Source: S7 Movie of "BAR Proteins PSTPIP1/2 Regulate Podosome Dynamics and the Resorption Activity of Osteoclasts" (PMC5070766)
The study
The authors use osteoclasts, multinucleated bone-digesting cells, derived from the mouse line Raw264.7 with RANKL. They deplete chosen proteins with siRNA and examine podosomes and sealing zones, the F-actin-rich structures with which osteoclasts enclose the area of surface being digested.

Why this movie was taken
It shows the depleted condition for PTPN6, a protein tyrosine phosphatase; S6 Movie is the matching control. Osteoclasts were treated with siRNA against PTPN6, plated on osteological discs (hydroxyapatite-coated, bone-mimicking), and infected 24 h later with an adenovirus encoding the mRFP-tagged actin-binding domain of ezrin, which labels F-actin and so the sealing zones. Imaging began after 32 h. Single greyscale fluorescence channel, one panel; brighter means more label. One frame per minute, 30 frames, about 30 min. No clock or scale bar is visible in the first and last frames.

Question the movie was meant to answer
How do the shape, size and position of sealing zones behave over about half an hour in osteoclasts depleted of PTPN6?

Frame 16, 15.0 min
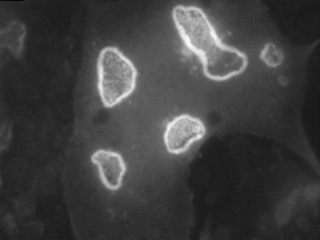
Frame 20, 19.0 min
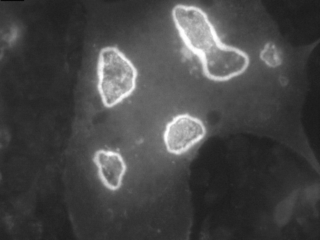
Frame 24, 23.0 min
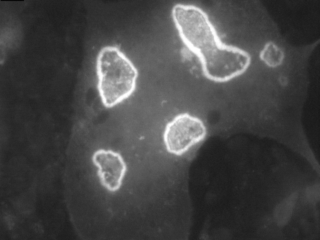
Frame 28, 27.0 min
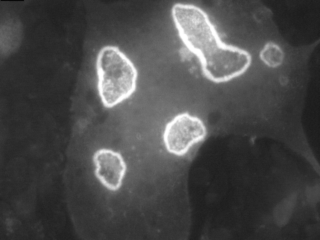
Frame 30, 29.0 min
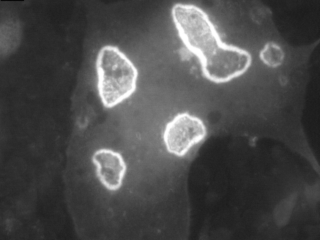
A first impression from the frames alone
An actin body seems to leave a sealing zone, travel outward, stop, and later look like a tiny ring. Seen: a faint patch at the zone's outer margin at 15 min is a free streak at 16 min and farther out at 17 to 19 min. From about 20 to 26 min a spot of varying brightness sits near the stopping point, and at 27 to 28 min it has a small hollow outline. This happens while the opposite wall of the same zone is moving back outward. Established: podosomes normally spread by turnover, fission or new assembly, and vesicles can also carry actin. Inference: material released from a belt may seed a new podosome ring at a distance. An unrelated new podosome at the same place is a serious alternative, because the signal is weak or absent in some frames. The notes do not mention it.

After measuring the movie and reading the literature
Actin streak leaves sealing zone, then spot flickers
In one osteoclast treated to deplete the phosphatase PTPN6, a comet-shaped patch of actin moves about 10 micrometres out of a sealing zone in about three minutes, and a small flickering spot then sits near where it stopped; it may be actin on a travelling vesicle, but no membrane marker was filmed to show that.

The tests that would settle the mechanism (membrane marker, z-sections, seconds-scale imaging) cannot be run on this movie, and the controls could not be scored. What follows is one event in one cell.

Seen. In this PTPN6-depleted osteoclast the sealing zones barely change. At 15 min the upper-left wall of the notched zone bulges; a minute later an actin streak is free in the cytoplasm. It moves 12 px in each of two minutes, then 6, then 3-4, the last steps partly back towards the zone. Using the bar in Fig 3C, that is about 5 um per minute at first and some 10 um in all. Its front is sharp, its tail fades towards the zone, and its long axis lies within about 11 degrees of its travel.

Near the stopping place the cytoplasm had been blank for 17 frames. Afterwards a spot flickers: 6 of 13 frames exceed every value from 291 random sites, but 6 of 13 are not clearly above noise, including 18 min, the very frame that should link streak and spot. Its frame-to-frame change is over twice the largest in the null. Drift is too small to explain this and exposure steps are normalised out. A hollow outline is visible in some dim frames, but the radial profile barely supports it, and apparent two-minute cycles sit at the sampling limit.

Inferred. The movement and tail look like a vesicle pushed by actin, and the flicker like actin coming and going on its surface. In the PSTPIP1-depleted movie, round dark vacuoles near a zone gain actin on one side and capped rings appear, though that is by eye and another knockdown. The first reader's idea, belt material seeding a podosome ring, gains little support: the parent zone loses nothing measurable, and of four excursions in S7 only one left a lasting spot. That count also weakens any general vesicle story. I give vesicle transport about 0.55, and identity of streak and spot about 0.65.

Repeats. The complete sequence appears in 0 of 5 other movies; related rings in 1 of 5; four could not be scored. Nothing here links the event to PTPN6.

Print. The passages of the paper that I read do not mention it, and the ten-minute stills of Fig 3 skip it. The nearest paper opened shows actin comets driving endocytic vesicles in OCRL-deficient fibroblasts; actin-coated macropinosomes and oscillating stationary cores in sealing zones are also known. What remains new is a single comet-like departure from a sealing zone.

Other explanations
1. Podosome or small podosome ring seeded by belt material (first reader): for, spot stays put afterwards, and stationary actin cores in sealing zones oscillate at about 100 s (PMC9255968). Against, parent zone shows no loss, 3 of 4 excursions left nothing lasting, no growth in 10 min, ring not measurable. Untested without vinculin or paxillin. About 0.15. 2. Spot independent of the streak: for, frame 19 within noise and reversal in frames 20-21; against, 0 of 291 random sites ever exceeded 0.214 while this one did in 6 of 13 frames straight after the streak arrived (the random sites were not a dedicated search for all new spots). About 0.2-0.25, and compatible with the streak itself being a vesicle comet. 3. Dorsal ruffle, fold or actin wave: widefield cannot exclude it. About 0.15. 4. Drift, exposure or compression artefact: below 0.02.

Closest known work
Nearest opened: PMC4358339 (passages read): endocytic vesicles pushed by actin comets in fibroblasts lacking the 5-phosphatase OCRL. Same: actin tail behind a moving body. Differs: vesicle proven there, not here; no osteoclast or sealing zone. PMC8590015 (passages read): young macropinosomes carry a transient actin coat and are squeezed inward; epithelial cells, no launch from a sealing zone. PMC9255968 (passages read): about 100 s oscillation of stationary actin cores in sealing zones; nothing departs. PMC1779809 (passages read): dynamic sealing zones filmed each minute; the passages name no departing bodies. PMC3236215 (search excerpt only): comets and dynamin2. Actin flashing on phagosomes: recalled from memory, not found by search, a lead only. Left as new: one instance of a comet-like body leaving a sealing zone.

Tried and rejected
Counting departures across movies by temporal-median subtraction: finds the known S7 event, but remodelling and brightness swings swamp S1, S6, S2 and S12, and S9 has no resolvable zones. A 2-min oscillation: rejected, equals the Nyquist limit. Radial profile for a ring: dip of 0.02 at most, absent in frame 30. Loss from the parent zone: none. My earlier wording that the spot was present without a gap: withdrawn, because frame 19 is within noise at the fixed site. The recentred contrast (0.155-0.187 in dim frames) is biased by searching for a peak and not used. The S2 heat map was saturated by scaling and not used.

